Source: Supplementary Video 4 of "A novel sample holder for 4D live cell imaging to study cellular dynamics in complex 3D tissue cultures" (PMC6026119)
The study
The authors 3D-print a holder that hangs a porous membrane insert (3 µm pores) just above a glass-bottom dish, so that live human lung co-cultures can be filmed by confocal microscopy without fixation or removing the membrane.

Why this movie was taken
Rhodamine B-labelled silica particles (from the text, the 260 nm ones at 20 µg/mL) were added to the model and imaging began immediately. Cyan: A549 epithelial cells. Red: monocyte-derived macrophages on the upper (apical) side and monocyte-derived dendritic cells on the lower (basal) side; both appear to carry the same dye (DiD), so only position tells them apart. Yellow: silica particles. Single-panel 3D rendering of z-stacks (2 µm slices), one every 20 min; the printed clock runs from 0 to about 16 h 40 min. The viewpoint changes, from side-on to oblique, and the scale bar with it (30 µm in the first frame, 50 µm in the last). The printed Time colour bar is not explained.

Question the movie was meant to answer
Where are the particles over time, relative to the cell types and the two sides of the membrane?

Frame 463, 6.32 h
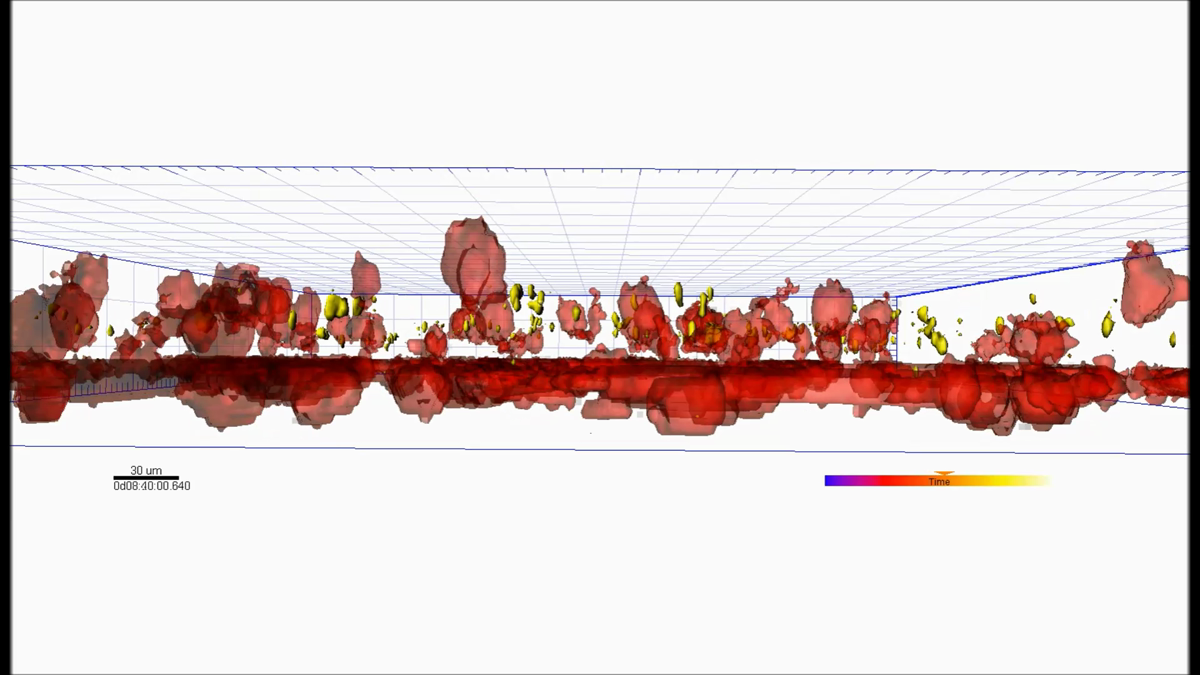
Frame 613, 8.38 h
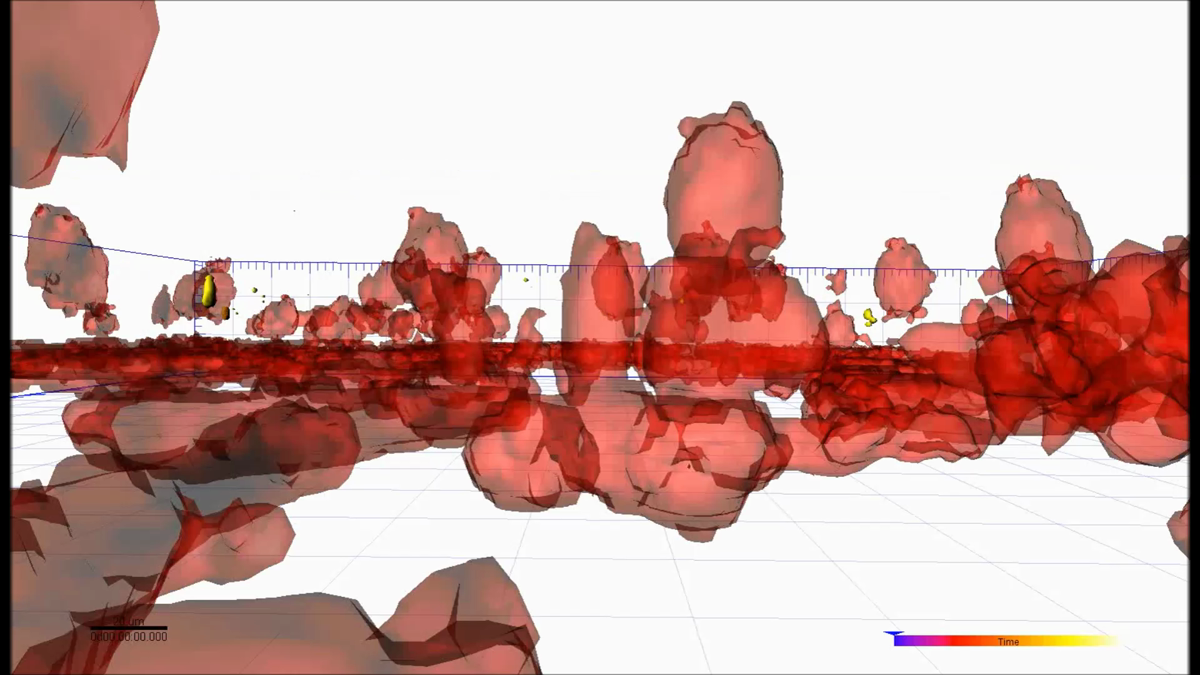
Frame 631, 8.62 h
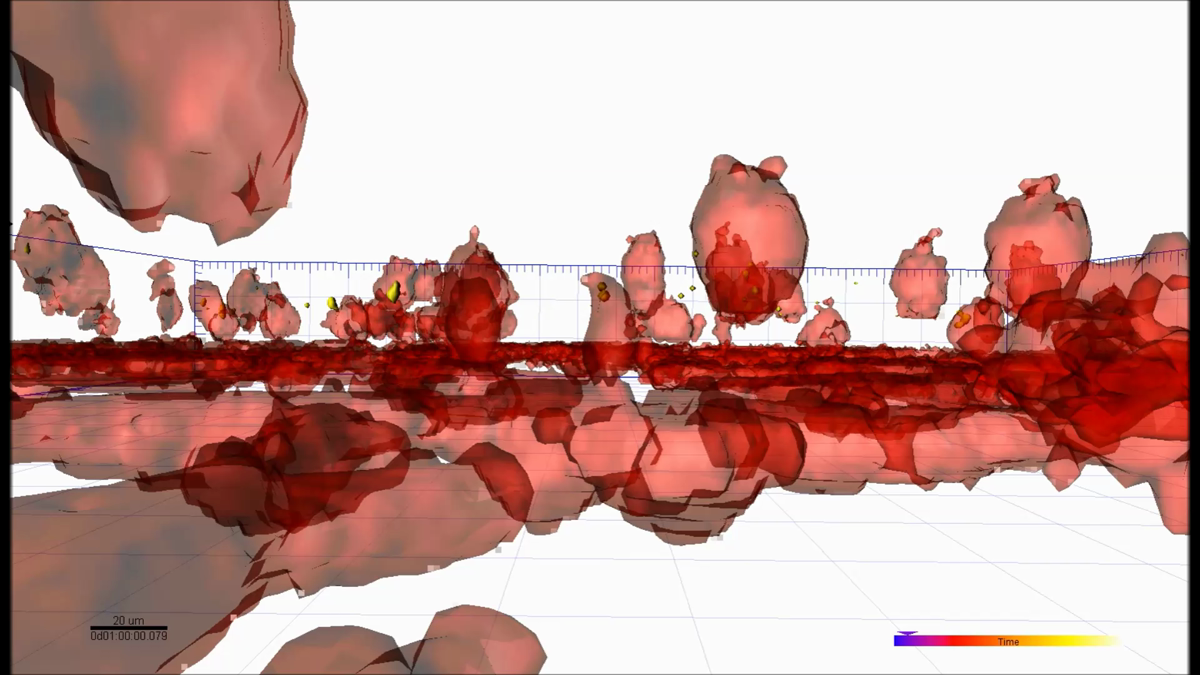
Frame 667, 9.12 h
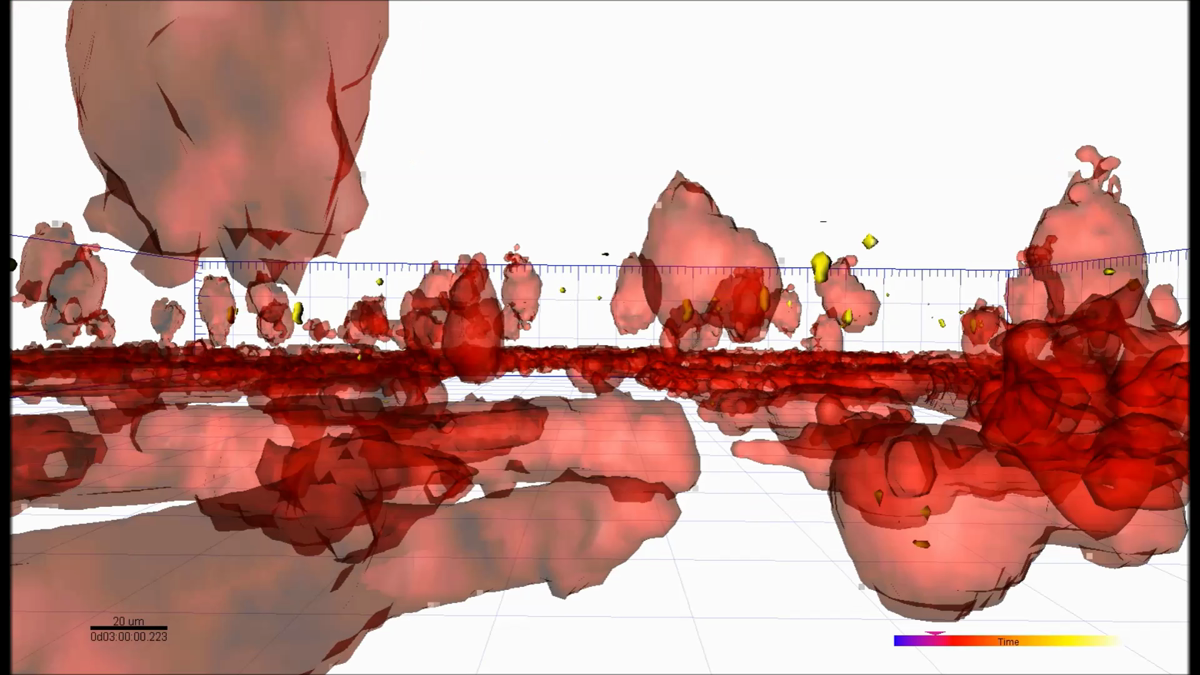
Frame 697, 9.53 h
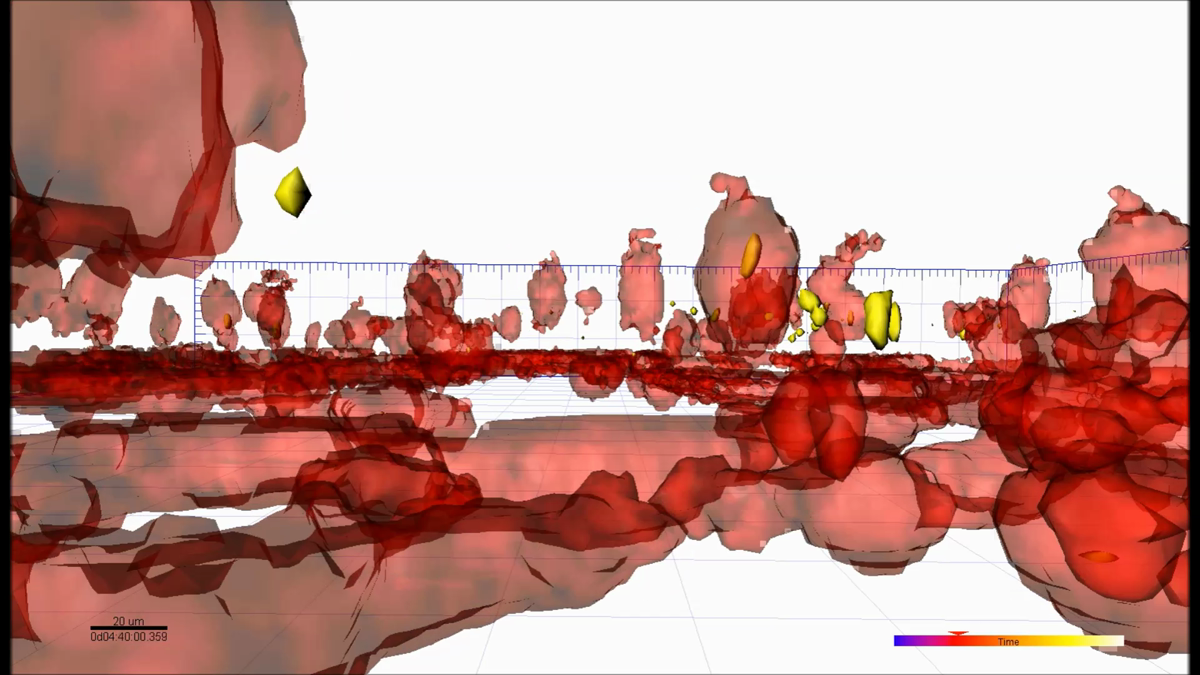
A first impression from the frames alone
Silica appears at the membrane as the DiD-positive sheet breaks up. Seen: for about 10 h the membrane band is nearly continuous and almost free of silica. From about 10 h the band opens into gaps and rounded bulges, while specks multiply along it across the whole width. The close view shows specks between DiD-positive cells as well as over them. The notes treat retraction and accumulation as separate events. Inference: they may be linked. Spread dendritic cells may cap the pores, so retraction would open fluid paths. Retracting cells could also leave silica that was below detection, or expose sticky membrane. Known: 3 µm pores should pass 260 nm silica, so a late, field-wide onset needs explaining. Against a causal link: both could follow independently from elapsed time, declining cell health, or the view tilting as the culture sinks.

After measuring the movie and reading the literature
Late silica at membrane, link to retraction unproven
Silica does collect along the porous membrane mainly after about 10 hours, but the cell layer that seems to break open was never closed, and the slight tendency of specks to appear where cells have just left can be explained by the cells having hidden them from view.

The question was whether silica appears at the membrane because the dendritic cells beneath it let go. The experiment that would decide this, raw stacks or inserts without dendritic cells, is not available, so cause stays untested. There is one silica recording.

Half of the observation holds. In the side view the membrane band is almost free of silica for about eight hours, shows first specks at 9-10 h and fills steeply from 12 to 16 h. The oblique view shows small specks rising more gradually.

The other half is mostly viewpoint. Seen from above, the red cells were never a sheet: both sides together cover 33-42% of the field in the first hours and 22% at the end, a slow decline from the first hour. They look like an unbroken band because the membrane first lies on the camera's horizon. The culture then sinks by about a fifth of the box height and the spaces between cells become visible. Basal cells do bulge more, so part of the change is real.

Lack of free membrane therefore cannot be the main reason for the delay: most of it was uncovered from the start. Tile by tile, cell loss and specks are uncorrelated (110 tiles, rho -0.05), and 19 of 20 side-view blocks gain silica without thinning first, although that view collapses depth.

One measurement went the other way. Timed from each speck's first appearance, the open places where specks arise had been red 0.7-2 h earlier more often than chance (132 of 145 specks, 0.205 v 0.124). But red cells hide specks: they are seen in 11% of frames when covered and 51% when open, and 29% of the 17 formerly covered specks had already shone through the red, against 2% of the rest. Against places equally close to a red cell the excess falls to 0.193 v 0.156, p=0.08. Departure of a cell that hid the speck explains this at least as well as departure that let it through; a modest local effect is not excluded.

The likelier account, partly inferred, is serial: apical build-up, slow crossing of the epithelium, later arrival at the membrane. On 3 um inserts bare membrane passes a large share of diesel particles but about 1% crosses with A549 cells; silica transcytosis is described in these cells.

The source paper already reports and plots the late basal signal and shows one dendritic cell retracting after uptake. It does not mention the sinking, which would matter for an apical/basal split at fixed height; whether theirs was is not stated.

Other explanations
1) Retraction uncaps pores or leaves silica, locally, on top of a general delay: about 12%. For: a check. Against: masking and matched null, no tile correlation, 64 of 81 open specks were not formerly red above 40%.
2) Retraction of a capping sheet as the main cause of the field-wide onset: about 3%. Against: no sheet; open field from 0 h.
3) Onset purely viewpoint or masking: about 7%. For: early edge-on view; red hides most specks. Against: open field in the oblique view also gains specks late; the paper's stack-based Fig. 4d has a late basal rise.
4) Particle uptake makes basal cells round up: about 5%. For: no clear break-up in silica-free Video 2; Supplementary Fig. 4. Against: red loss starts near 1 h. No matched control.
5) Aggregates growing past the rendering threshold: plausible contributor, not separable from arrival.

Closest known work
Nearest: PMC6026119 (source, opened): same recording, late basal silica reported. Left as new: only the measurement that the basal cells are no closed sheet, that the sample sinks, and an unproven local lean.
PMC11110323 (opened, passages): diesel particles on 3 um PET inserts, 37-75% cross bare membrane, about 1% with A549, 24 h. Same: epithelium restricts passage. Differs: passages read describe no basal dendritic cells and no time course; other particle.
PMC9178038 (opened, passages): transcytosis of silica agglomerates in alveolar cells including A549, basolateral exocytosis. Differs: rapid, no hanging cells.
PMC2039730 (opened, passages): same kind of triple co-culture, 24 h end point, no kinetics.
PMC5099832, PMC6768543: search abstracts only. One search for basal cells blocking pores found nothing relevant.

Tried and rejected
First band-edge detector locked on the macrophage layer, replaced in a check (its 0 h value still fails, ignored). First box-line search too sparse, redone in a check. Fixed-window local test negative; birth-aligned test positive; then checked for masking and proximity, which removed significance. Checks pool apical and membrane specks, and apical and basal red. Not done: tiling the close view, correcting the homography for sinking beyond shifts of 6 and 12 px.

